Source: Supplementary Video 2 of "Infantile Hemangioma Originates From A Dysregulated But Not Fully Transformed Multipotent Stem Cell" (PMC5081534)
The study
Infantile hemangioma is a common vascular tumor of infancy. The authors isolated CD133-expressing hemangioma stem cells (HemSCs) from surgically removed human tumors, profiled their genes and surface markers, and grew them as tumorspheres (three-dimensional cell clusters) in culture.

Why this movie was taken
It is one of three videos from live imaging of HemSC-derived tumorspheres; 13 were imaged for about 21 h. Spheres are first grown in non-adherent plates, then placed on an adherent matrix (Matrigel or fibronectin). This is a single greyscale panel that looks like transmitted light. Cells were stained with the nuclear dye Hoechst before imaging, but no fluorescence is evident in the frames seen. The printed clock runs from 00:00 to 19:00 in the usable frames, apparently hours:minutes, probably about 30 min per frame. No scale bar is given; the patient sample and how the three videos differ are not stated.

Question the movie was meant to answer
How do the tumorspheres and the cells around them on the substrate behave over time, and do they interact?

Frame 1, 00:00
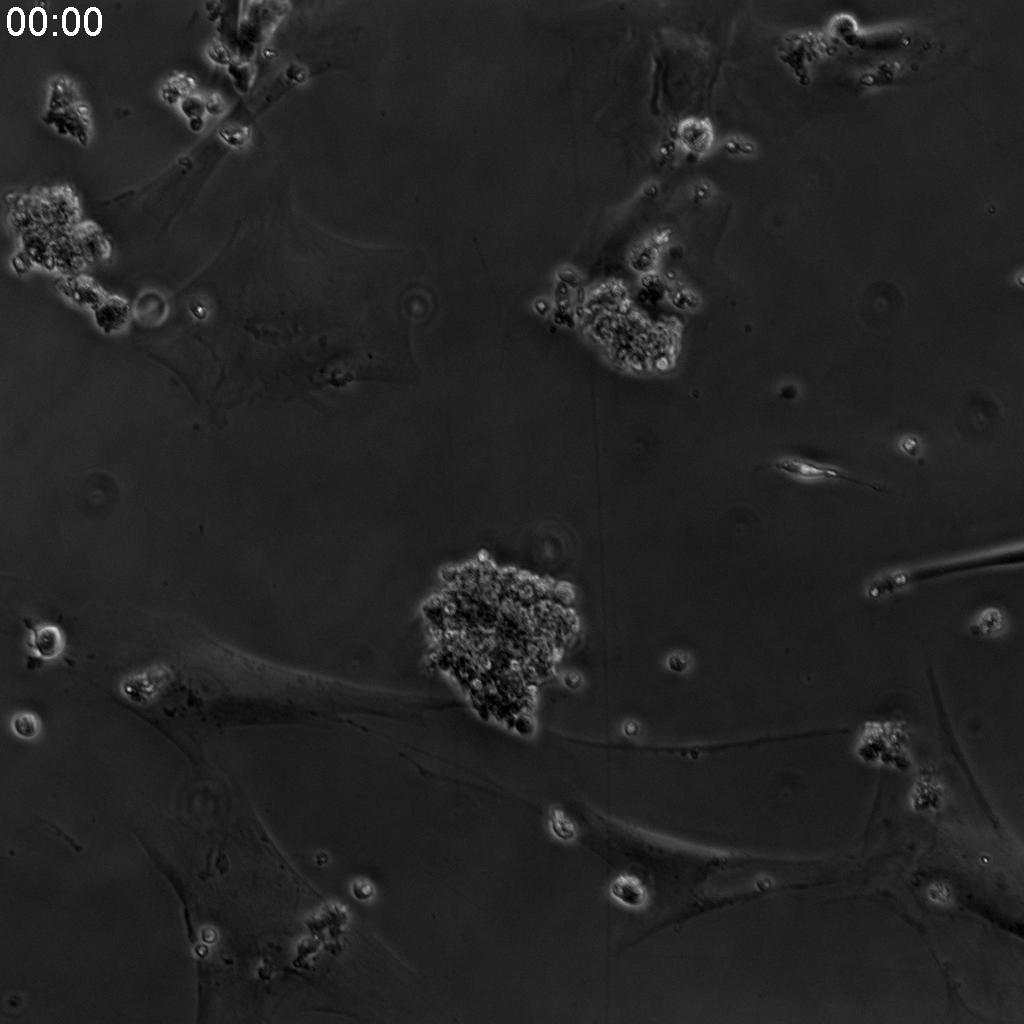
Infantile hemangioma is thought to arise from stem cells that can give rise to endothelial, pericyte-like and fat lineages. Here those CD133-selected HemSCs have first been grown without anchorage, where cell-cell adhesion holds them together as tumorspheres, and then moved to an adhesive matrix. Contact with matrix normally lets integrins engage, so cells can build focal adhesions, spread and crawl; whether cells leave or join a sphere depends on how that traction compares with cohesion inside it. The movie asks how spheres and substrate cells behave together.

At the start both states coexist. The central sphere is a compact, knobbly mass of small rounded units, with no skirt of spreading cells around it, and smaller, looser clusters lie above it and to the side. Around them, very large, thin cells have already flattened, with long tapering processes and faint stress-fibre-like streaks, a mesenchymal look. One such cell reaches the base of the central sphere, and a slender process on the other side runs toward a small distant clump, so physical contact is plausible, though one image cannot separate attachment from overlap. A small bipolar cell lies alone between the clusters, apparently polarised for migration. Scattered round bodies may be unattached, dividing or dying cells, and the granular clumps may include debris.

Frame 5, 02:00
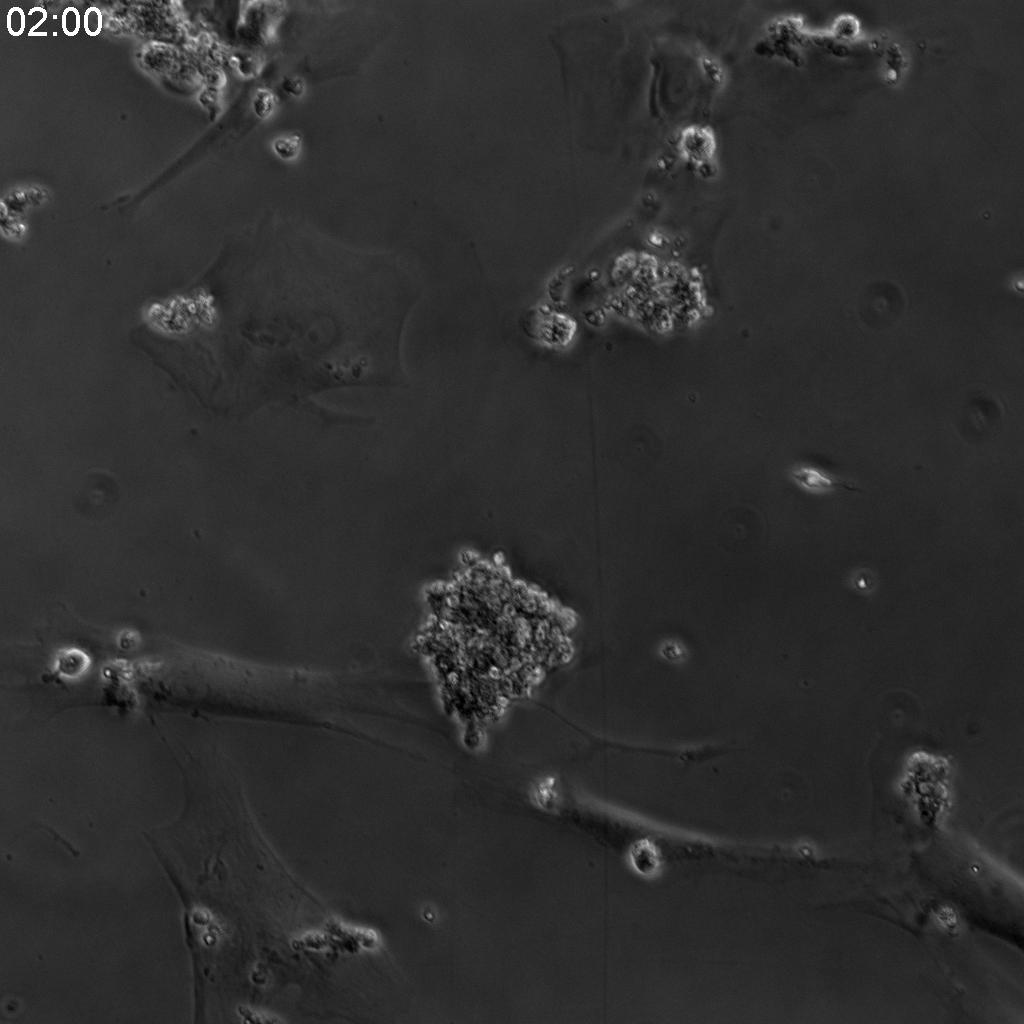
Over these two hours many substrate cells are pulling in, and the central sphere already yields locally while staying cohesive. Its lower tip swings toward the long cell on its left by about a quarter of the sphere's width, while its top stays put, so a pull from that cell at the base is plausible; rearrangement inside the sphere is an alternative. The slender cell at the sphere's base withdraws its far end from the distant clump, while its near end still runs to the sphere margin and steepens, as if under tension. This strengthens the case for attachment, though not proof. The spread cell below the sphere loses its broad lower flank within the first half hour and becomes a spindle. Actomyosin contraction with release of rear adhesions would explain both retractions, but a response to handling or the new imaging conditions is also possible.

The lone bipolar cell shortens its processes and thickens with almost no displacement, so my reading of it as polarised for migration is weakened.

The large left cluster leaves its place by 00:30, and a cluster of similar size now sits against the clump on the upper-left cell and stays there. It probably drifted and docked rather than crawled, so a loose cluster can join a neighbour quickly. A rounded body near the upper cluster instead creeps toward it stepwise, perhaps drawn by underlying cells.

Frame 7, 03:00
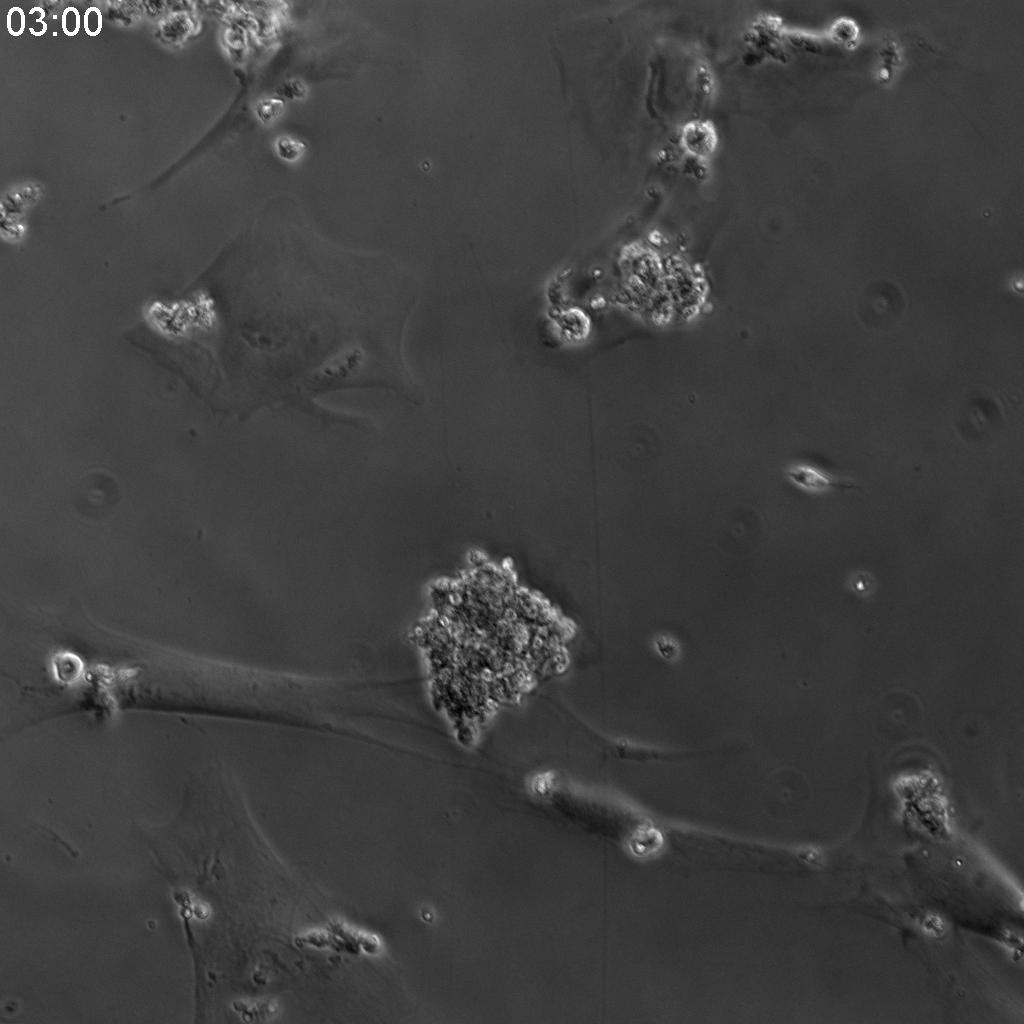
The slender cell at the base of the central sphere now shifts its body toward the sphere. Its thicker, granular part slides inward in two steps along the process that still reaches the sphere margin, while a thin trailing process stays behind it. A short side branch at the bend appears at 02:30 and is gone by 03:00, consistent with brief probing. Traction through an anchored process would explain this, making a working attachment likelier, although the process could grip the matrix under the sphere instead.

The spindle below gathers its bulk toward its sphere-facing end and thins at the other, so contents are being redistributed more than the whole cell is moving. The large cell at lower left withdraws the fine process that reached up to the long cell beside the sphere, while that long cell fans out at its far end, so retraction is no longer general.

The rounded body comes closer to the upper cluster. The central sphere's lower tip stays displaced toward the long left cell and hardly moves further, so pull and resistance seem close to balance there; no outgrowth shows.

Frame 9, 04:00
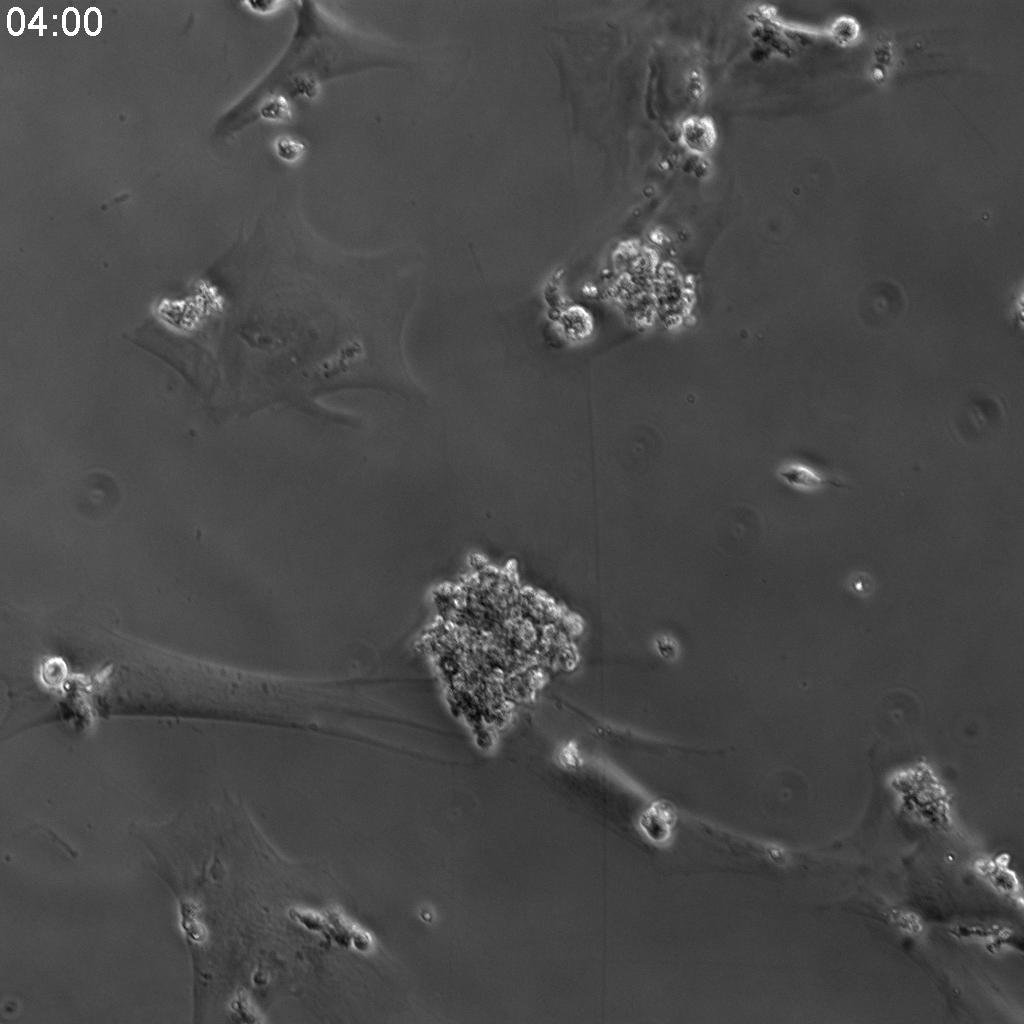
The central sphere now yields in the opposite direction without dispersing. Its lower tip, displaced toward the long left cell since 02:00, moves back toward the spindle in both half-hour steps, while its top and nearby stationary particles barely move. Pull from cells anchored under or beside it probably exceeds resistance at its base, but not the cohesion inside it; relaxation of the earlier pull, or active rearrangement by sphere cells, is an alternative.

The slender cell keeps sliding inward, and its trailing tip now follows slightly. The spindle draws its rear inward and swings its bulk up beneath the sphere, so it is now translocating rather than only redistributing its contents. A faint process beside the sphere's outer margin could be early outgrowth or an underlying cell.

At upper left, a cell withdraws its long process by 04:00, leaving a fragment where the tip had been. This is typical of contraction outpulling an adhesion. The large clump at its other end has been sliding out of view step by step, not suddenly, so the cell is probably moving off with its cargo or being drawn along by it.

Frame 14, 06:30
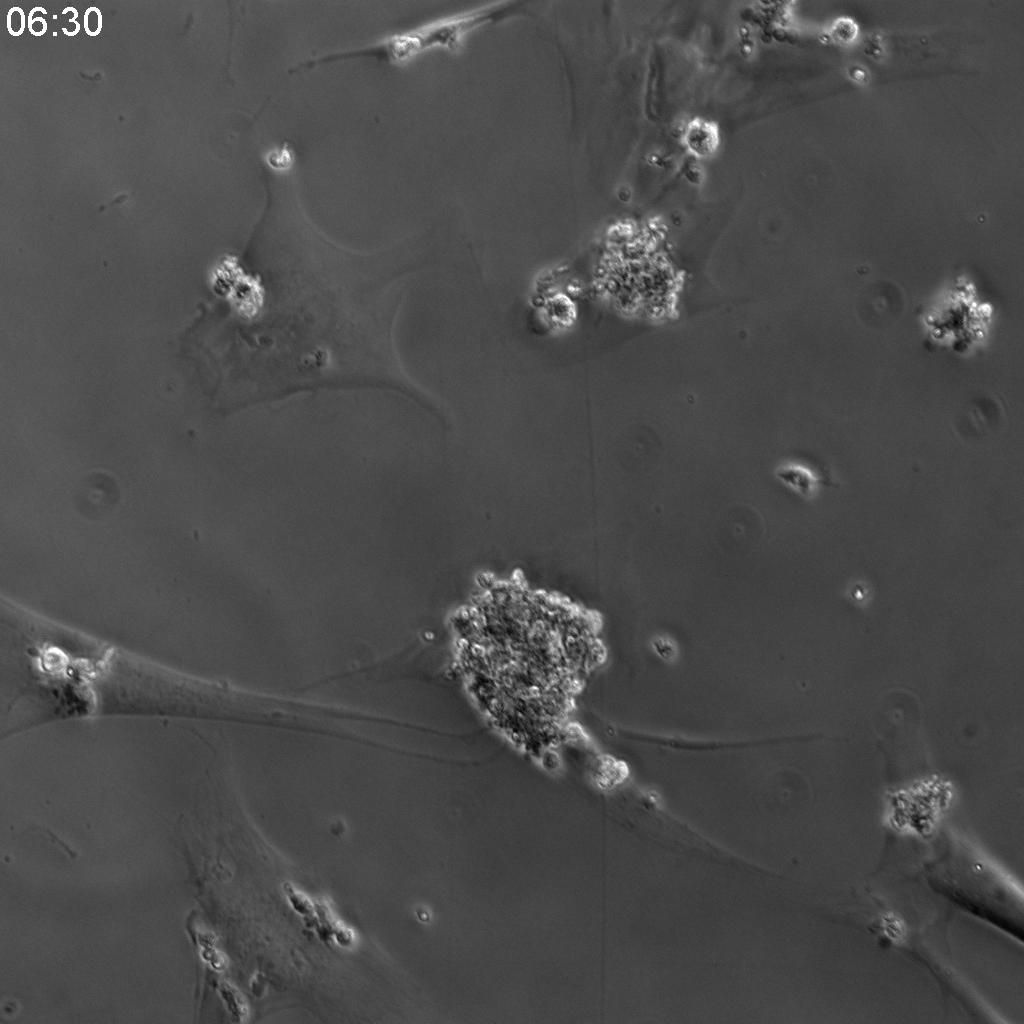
The central sphere and the spindle cell below it now pull together into close apposition, which fits traction from an attached cell. The spindle's rear process lets go of the spread cell behind it between 04:30 and 05:00, just as its front meets the sphere's lower tip. Its thick body then shortens against that tip and is mostly out of sight by 06:30, leaving a flat tail outside, while the separate rounded body riding on it is carried toward the sphere margin. The whole sphere shifts that way too, its tip furthest, while the nearby particle stays put, so cohesion holds. Whether the spindle joins the sphere or slides beneath it is unresolved.

Flattened cytoplasm now borders a sphere that first had no skirt. A tapered process lies on the flank facing the long left cell from 04:30, and by 06:00 a thin sheet with a ragged edge reaches past the upper shoulder, beyond ground the mass had covered. Sphere outgrowth or a spreading cell beneath it would both fit.

The slender cell's inward slide has reversed: its thicker part and far tip move outward, so it is not simply being drawn in. The upper-left cell contracts, then re-elongates by 06:30 in a new position. The large spread cell below it withdraws its outer edge and extends its opposite tip, apparently carrying its clump along.

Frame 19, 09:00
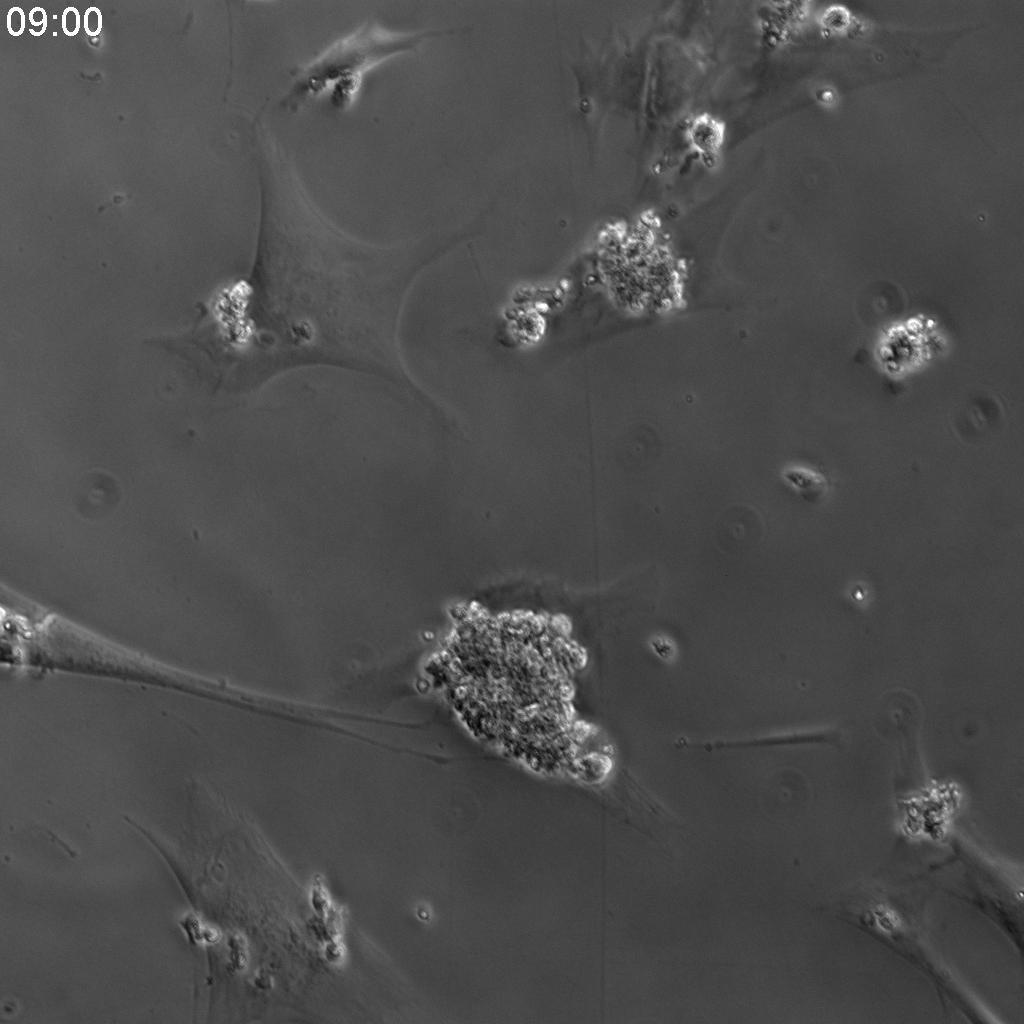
The central sphere now seems to be carried by spread cells at its base. Its upper edge retreats, mostly before 08:00, over a thin ruffled sheet that stays behind and sends a tapering process past the shoulder from about 08:00; after 08:30 its flank also shifts toward the long cell on the left. The sheet could be outgrowth or a cell uncovered as the mass moves, but because it already reached beyond the sphere at 06:00, uncovering alone does not explain it. The rounded units stay together.

The spindle's thick body disappears at the lower tip by about 08:00, while its tail stays outside, shortens and frays. The rounded body it carried docks on the tip at about the same time and remains distinct there, so it should not be taken for the spindle itself. The cell has either joined the sphere or slid beneath it.

The slender cell loses contact: its inner end withdraws from about 07:30 while its outer tip holds, leaving an isolated rod. Any attachment was therefore reversible, and the sphere's continued movement argues against this cell as its main puller.

The rounded body beside the upper cluster retreats, while the right-hand clump moves steadily inward with a dark, flat edge ahead, suggesting crawling cells beneath it.

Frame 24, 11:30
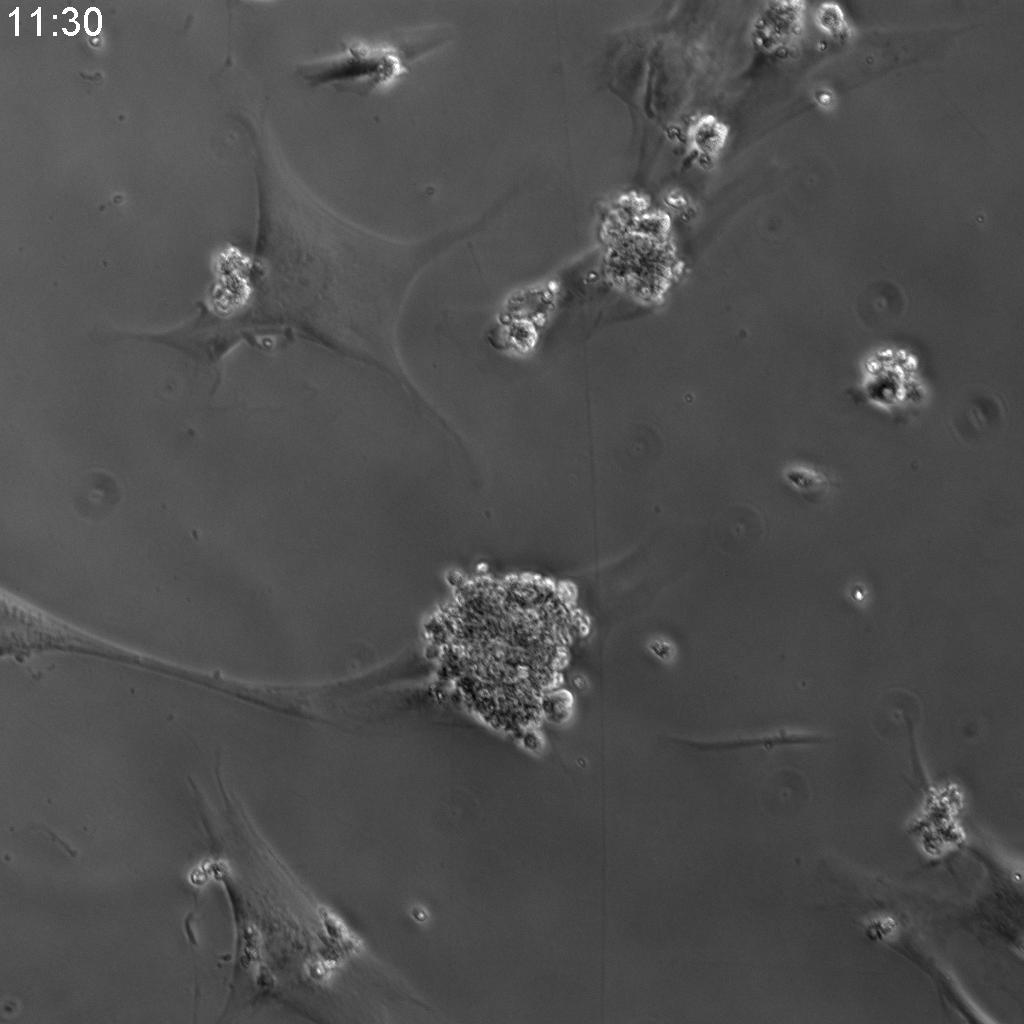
The central sphere reverses direction and rounds up without shrinking, probably because its lower anchorage gives way while adhesions elsewhere hold. Its lower tip draws upward, mostly in the first hour, as the frayed tail beyond it shrinks to a trace; its upper margin advances over much of the ground the thin sheet had occupied. At the upper shoulder, however, cytoplasm persists as a fan of fine streaks, so a spread cell there could be pulling the sphere back up. The rounded units stay together throughout.

The long left cell withdraws the two prongs that had run under the sphere. From about 10:30 its tip meets the cytoplasm that has bordered this flank since 04:30, so the two look like one broad fan by 11:30; contact is likelier, but overlap of two cells is possible. Dark, thick cytoplasm also appears right at the flank from about 11:00, while the left cell's own bulk is still far out, so a second cell may be surfacing there.

The rod-like cell re-extends outward by 10:30, then straightens, so it remains motile without regaining the sphere. The lower-left cell narrows after 10:30, leaving a fragment behind, as expected when contraction breaks rear adhesions. The upper cluster shifts away from its side body as its underlying cell narrows, while the right-hand clump keeps moving.

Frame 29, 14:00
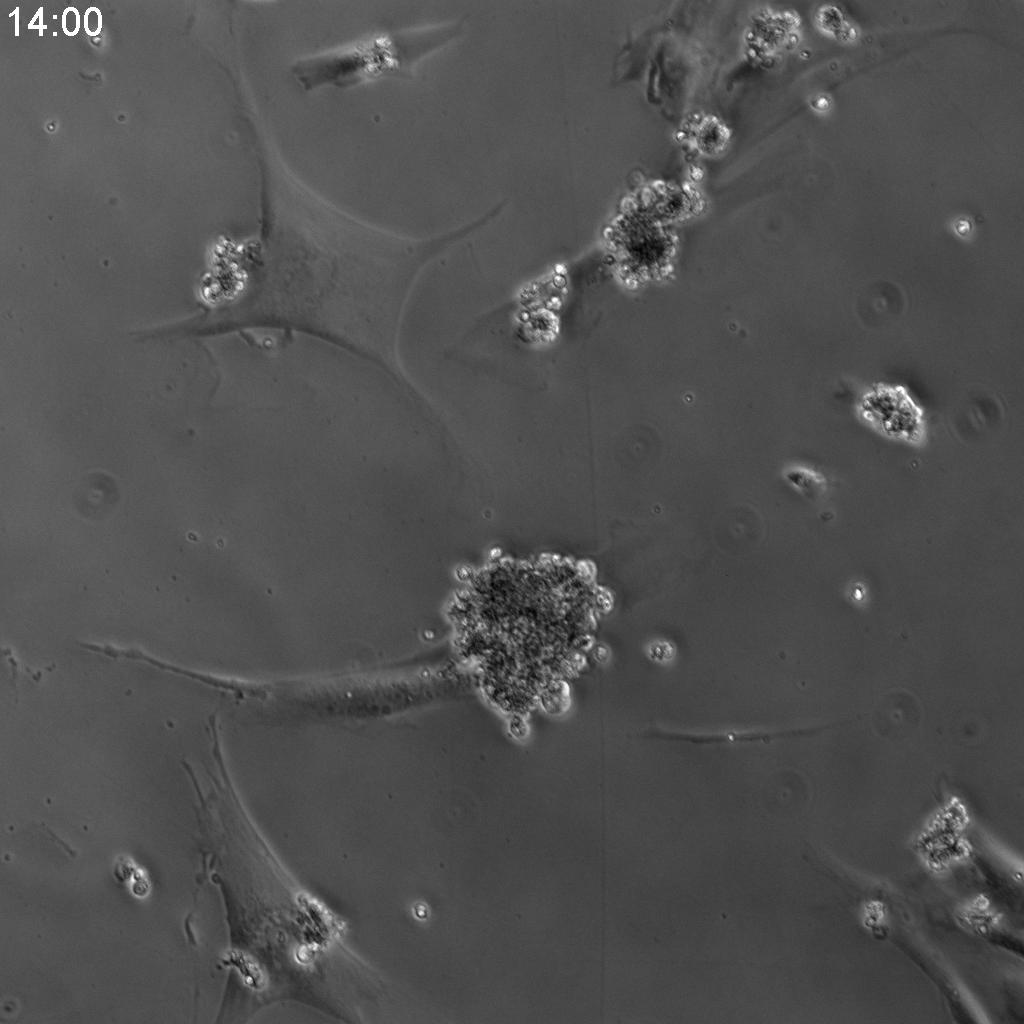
A thick, granular cell now emerges at the central sphere's flank and spreads outward, while the long left cell lets go. Between 11:30 and 12:00 the left cell's far bulk recoils away from the sphere and out of view, its connecting process thins and breaks into strands, and a rod-like piece stays behind; failure under actomyosin tension would explain this. The thick body at the flank was already appearing before that break, and its granules move away from the sphere, so it is probably a different cell coming from beneath or within the mass rather than the left cell arriving. It could be the spindle that vanished at the lower tip by about 08:00, but that is a guess. By 14:00 it meets the rod, whose outer tip extends again after 12:30, so the rod may be a remnant or the new cell's own process.

The sphere shifts away from the emerging cell, up toward the shoulder where the streaked fan persists, although its sharp upper edge fades by 14:00. Traction from that fan, or reaction to the emerging cell, could contribute. The sphere and the upper cluster darken inside together while their rims stay bright; the central sphere keeps its size and a stationary particle keeps its contrast, so thickening, tighter packing or a dying core is likelier than a focus change.

A chain of rounded units bridges the upper cluster to its neighbour by 14:00, possibly early coalescence. The lower-left cell sheds a small clump early on, which then settles nearby.

